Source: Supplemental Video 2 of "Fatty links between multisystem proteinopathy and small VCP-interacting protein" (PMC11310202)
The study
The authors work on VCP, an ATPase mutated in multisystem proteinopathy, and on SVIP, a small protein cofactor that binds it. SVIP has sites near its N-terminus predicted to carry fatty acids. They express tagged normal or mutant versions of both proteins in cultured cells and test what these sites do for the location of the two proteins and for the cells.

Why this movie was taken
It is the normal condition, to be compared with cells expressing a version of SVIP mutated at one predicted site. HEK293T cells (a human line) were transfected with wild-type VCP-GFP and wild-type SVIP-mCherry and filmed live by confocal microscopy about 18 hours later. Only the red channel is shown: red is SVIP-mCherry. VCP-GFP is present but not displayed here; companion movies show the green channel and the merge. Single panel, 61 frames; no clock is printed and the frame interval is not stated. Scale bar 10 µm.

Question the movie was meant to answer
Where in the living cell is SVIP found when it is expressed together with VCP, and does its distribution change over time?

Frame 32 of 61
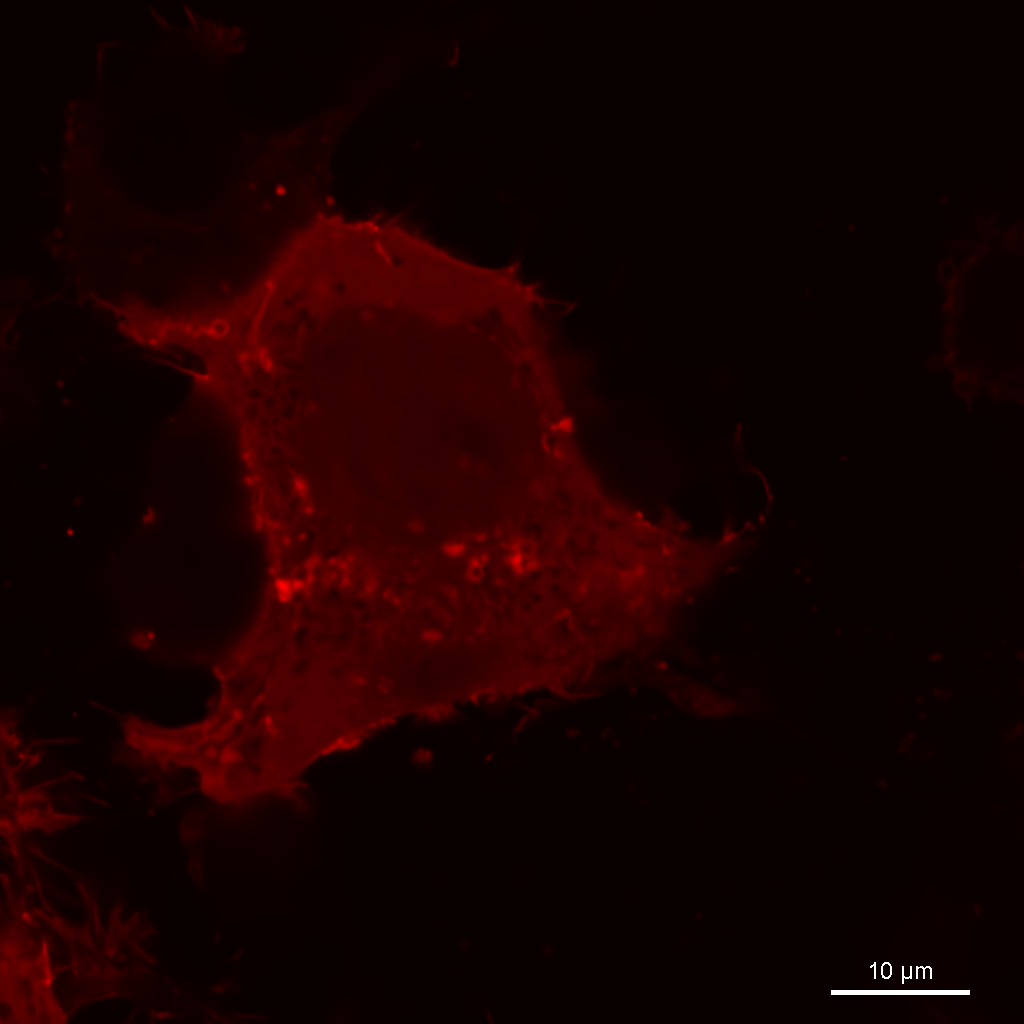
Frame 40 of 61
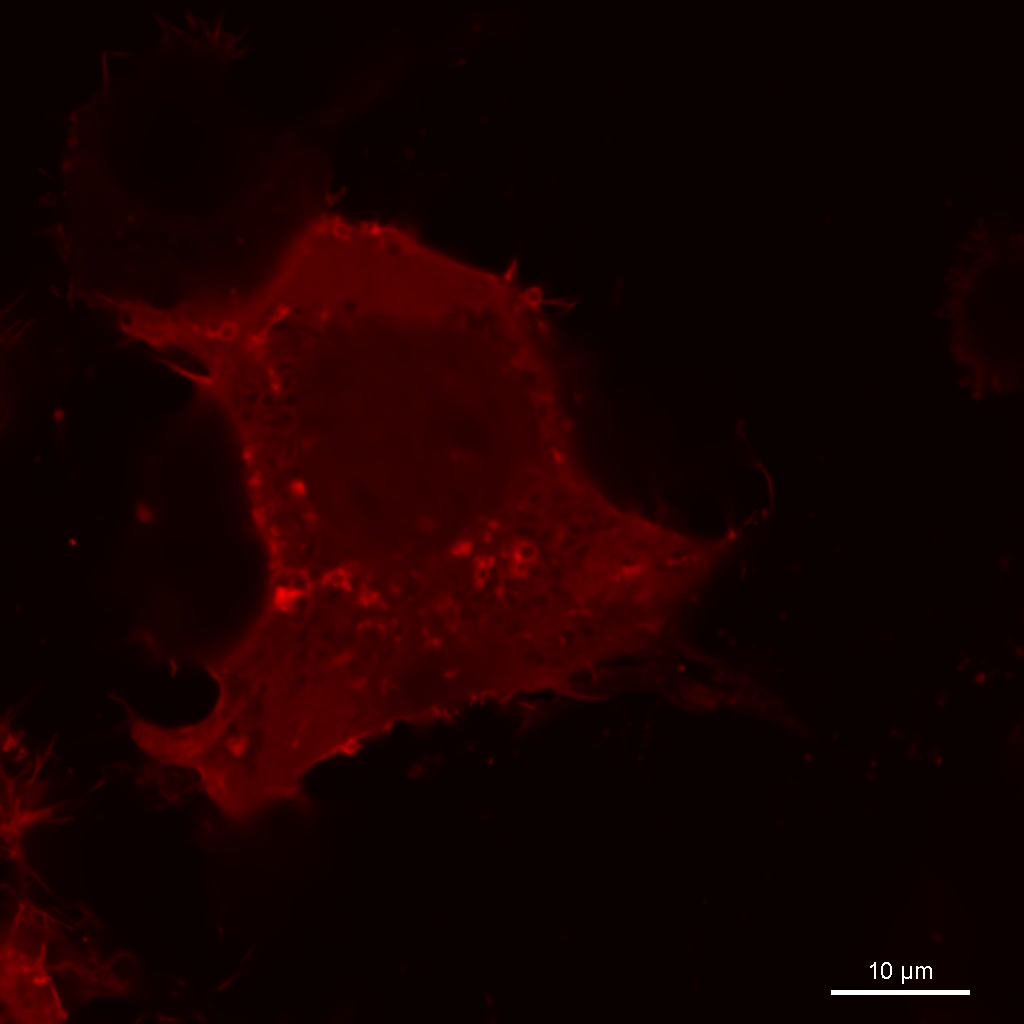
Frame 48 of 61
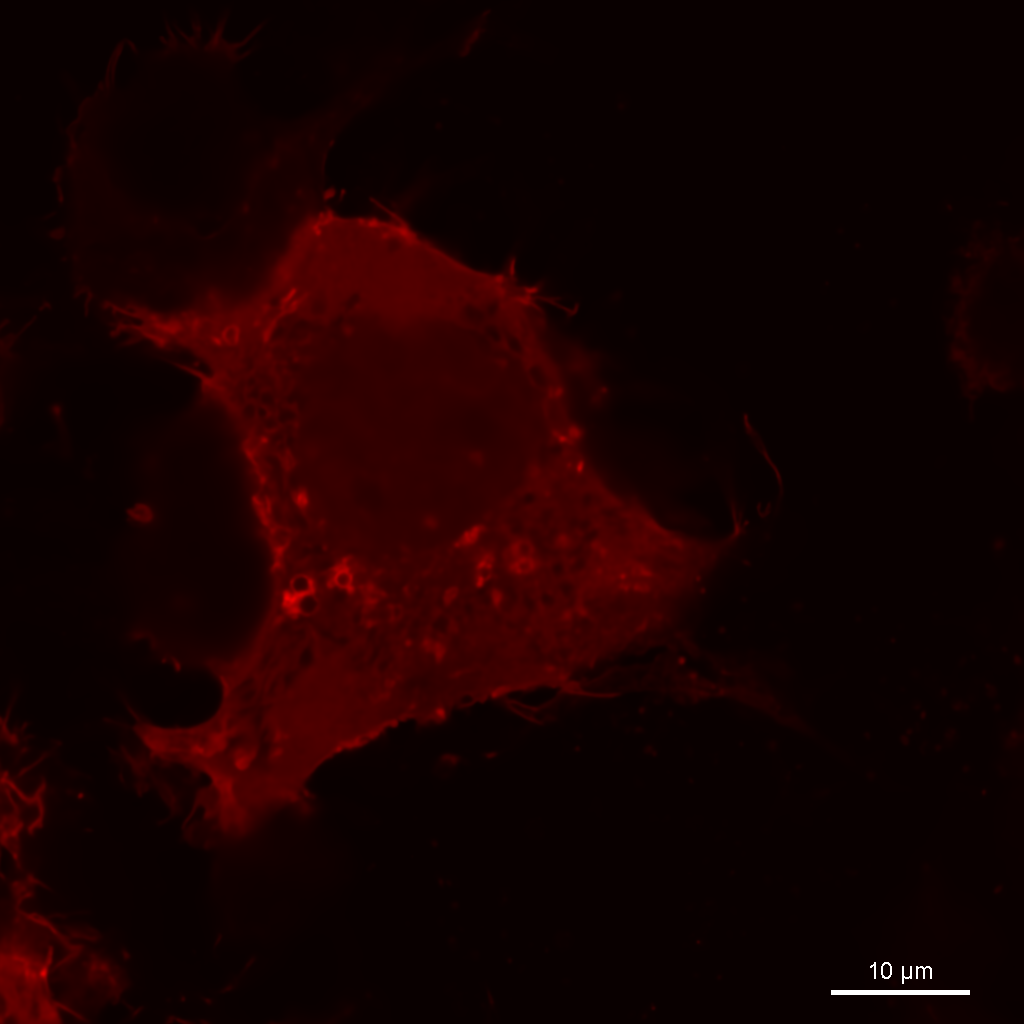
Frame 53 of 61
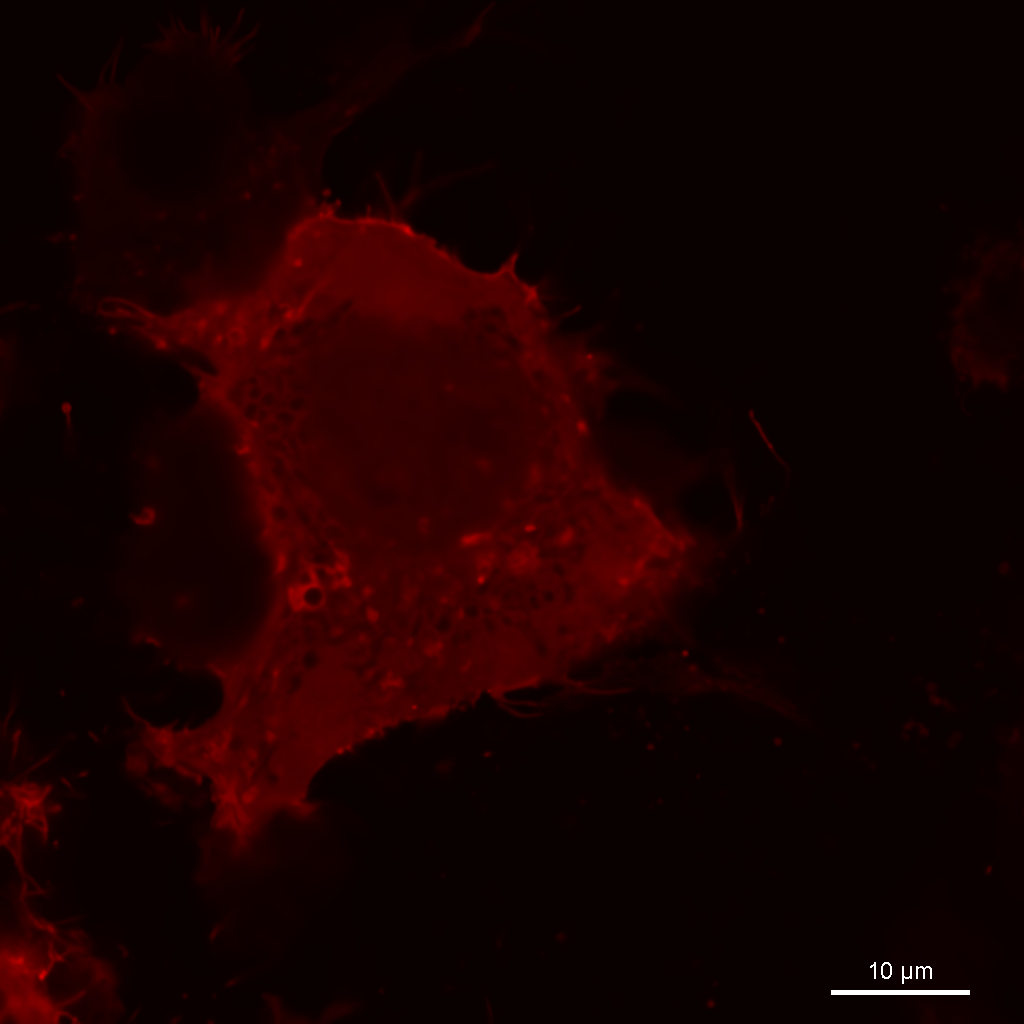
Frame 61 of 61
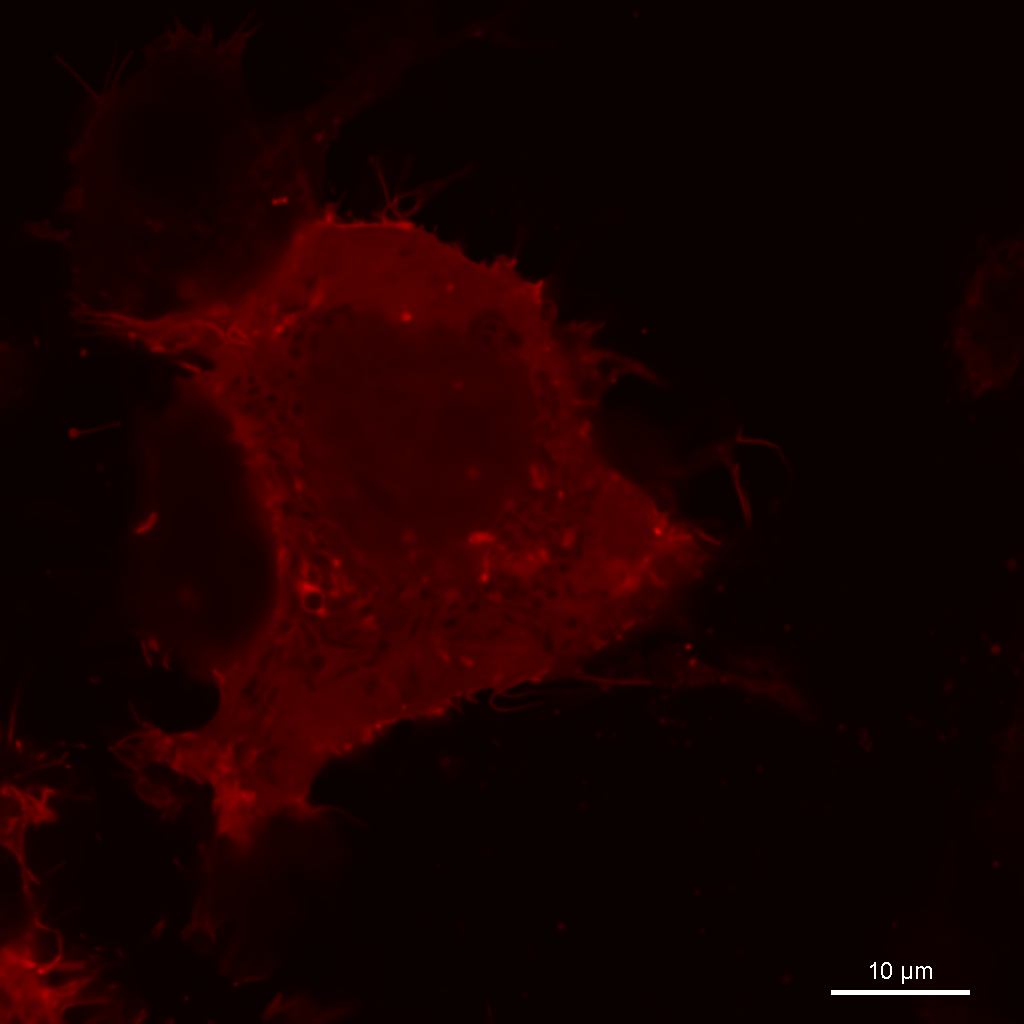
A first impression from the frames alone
One vesicle keeps a wide dark lumen while its SVIP rim and flank dim. Seen: at frames 43-48 this vesicle has a sharp dark lumen, a rim and a very bright body against it. By frames 53-57 the lumen is still round and darker than the cytosol, but the bright body has gone and most of the rim is thin. Inference: a dark lumen means the section still passes near the vesicle's middle, so for this organelle the fall is hard to explain by it leaving the section. Either attached SVIP-rich vesicles left, or SVIP came off a membrane that stayed. This is the best place in the movie to separate real SVIP loss from focus drift, and it qualifies the notes' preferred explanation for the falling vesicle pool.

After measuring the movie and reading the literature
Bright neighbours fade; the vesicle's exposed rim stays
In the one vesicle followed, the dark interior stays and the part of the SVIP rim that can be measured alone does not dim; what fades is a clump of bright bodies and two neighbouring rings, which lose SVIP and VCP together, more likely by moving out of the thin optical section than by losing SVIP.

First, what cannot be tested: this is one vesicle in one cell, imaged in a single plane with no stated frame interval, no z-stack and no second membrane marker. The cause of the fading is therefore inferred.

The first reader saw a vesicle whose interior stays dark while its SVIP rim and bright flank fade, and argued that, since the section still crosses the vesicle, SVIP or attached vesicles must have left. Two parts hold. The lumen stays dark from frame 43 to 61, and the flank's excess falls from 26k to 2k.

Dimming of the vesicle's own rim is not confirmed. On the right-hand arc, which touches no neighbour, SVIP above cytosol goes from about 18 to 26 units and VCP from 44 to 51; averaged over the whole rim both are flat. My first, larger rise was mostly a small body that lodges at the lower right from frame 53. The side facing the flank does fall in both channels, but there the rim cannot be separated from the bodies pressed against it, so loss from that stretch remains open.

In the VCP channel the flank breaks up into small rings and lobes, and it loses VCP in step with SVIP. This argues against selective release of SVIP. In the same few frames the ring above fades to a level no different from plain cytoplasm (score 23 at frame 54; 95th percentile of 200 random positions 28), and a ring is back in its place by frame 59 (score 61; 99th percentile 36). It is visible by eye. If it is the same ring, it moved in depth and came back. The other neighbouring ring and the flank did not return, and the flank does not look defocused as it fades, so true dispersal stays a serious rival at about one third. The signal was not simply carried aside in the plane nearby, because a box round the whole cluster also loses it. Bleaching is about 6% over the whole movie, and there is no shared loss of sharpness across the cell, though a very small focus drift is possible.

The reader's logic is half right: a dark lumen shows that this vesicle stays in the section but says little about bodies beside it. The paper reports SVIP and VCP on such vesicles and follows none of them in time. A 2011 study speculated that SVIP dissociates from VCP-positive vacuoles; where the rim can be read, this vesicle does not support that. It should not be cited as evidence of SVIP loss.

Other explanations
1. SVIP came off a membrane that stayed (about 4%). Against: clean right arc does not fall, whole rim flat, SVIP/VCP ratio not down. Not excluded on the flank-facing side, where SVIP and VCP could have come off together.
2. Attached bodies truly left, dispersed or fused (about 33%, inside the best explanation). For: the flank stays lost; no blur; a body lodges at the lower right from frame 53. Against: not moved intact within the plane nearby, since mean excess in a 140 x 100 px box round the cluster also falls (red 12.2 to about 7, green 16.9 to about 7).
3. Field-wide focus drift (about 6%). For: a sub-micrometre drift could make objects at other heights vanish, and the whole-cell bright pool falls in both channels (red 10.3 to 4.2, frames 48-55). Against: no common sharpness change.
4. Bleaching (about 1%). Against: about 6% over the whole movie.
5. Other (about 1%).

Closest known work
PMC3164199 (opened, passages) is nearest: SVIP overexpression in HeLa sends VCP to juxtanuclear LAMP1-positive vacuoles and foci; some VCP vacuoles lack SVIP and the authors speculate that SVIP dissociates there. Same: VCP-strong rings beside SVIP-richer bodies. Differs: immunofluorescence, no time course in the passages read; here SVIP stays on the measurable rim. Left as new: only that one ring keeps both proteins through frames 43-61.
PMC7820495 (opened, passages): SVIP recruits VCP to dynamic lysosomes in fly muscle; no SVIP loss from a single vesicle in the passages read.
PMC4574298 (not opened, search abstract only): lysosomal tubules extend, retract, fuse and split.
PMC11310202: source paper, opened.

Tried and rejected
The claim that the rim doubles was withdrawn after sector-by-sector measurement. The claim that the lumen widens was reduced to 'does not shrink' because two other fits are flat. Flank red/green ratios above 2 at frames 59-61 were discarded as near threshold. After about frame 55 the third-ring tracker no longer holds a clear ring, so its later scores were not used as a return. The G2A vacuoles (2 distinct ones; entries 'a' and 'c' are the same) rise without a peak out to 15 px, but the profiles may stop before full cytosol, so this is a weak negative control. Video 8 shows VCP rings beside red LysoTracker-positive bodies but could not be measured the same way. Four literature searches (19, 20, 21, 26) found no single-vesicle record of SVIP loss.

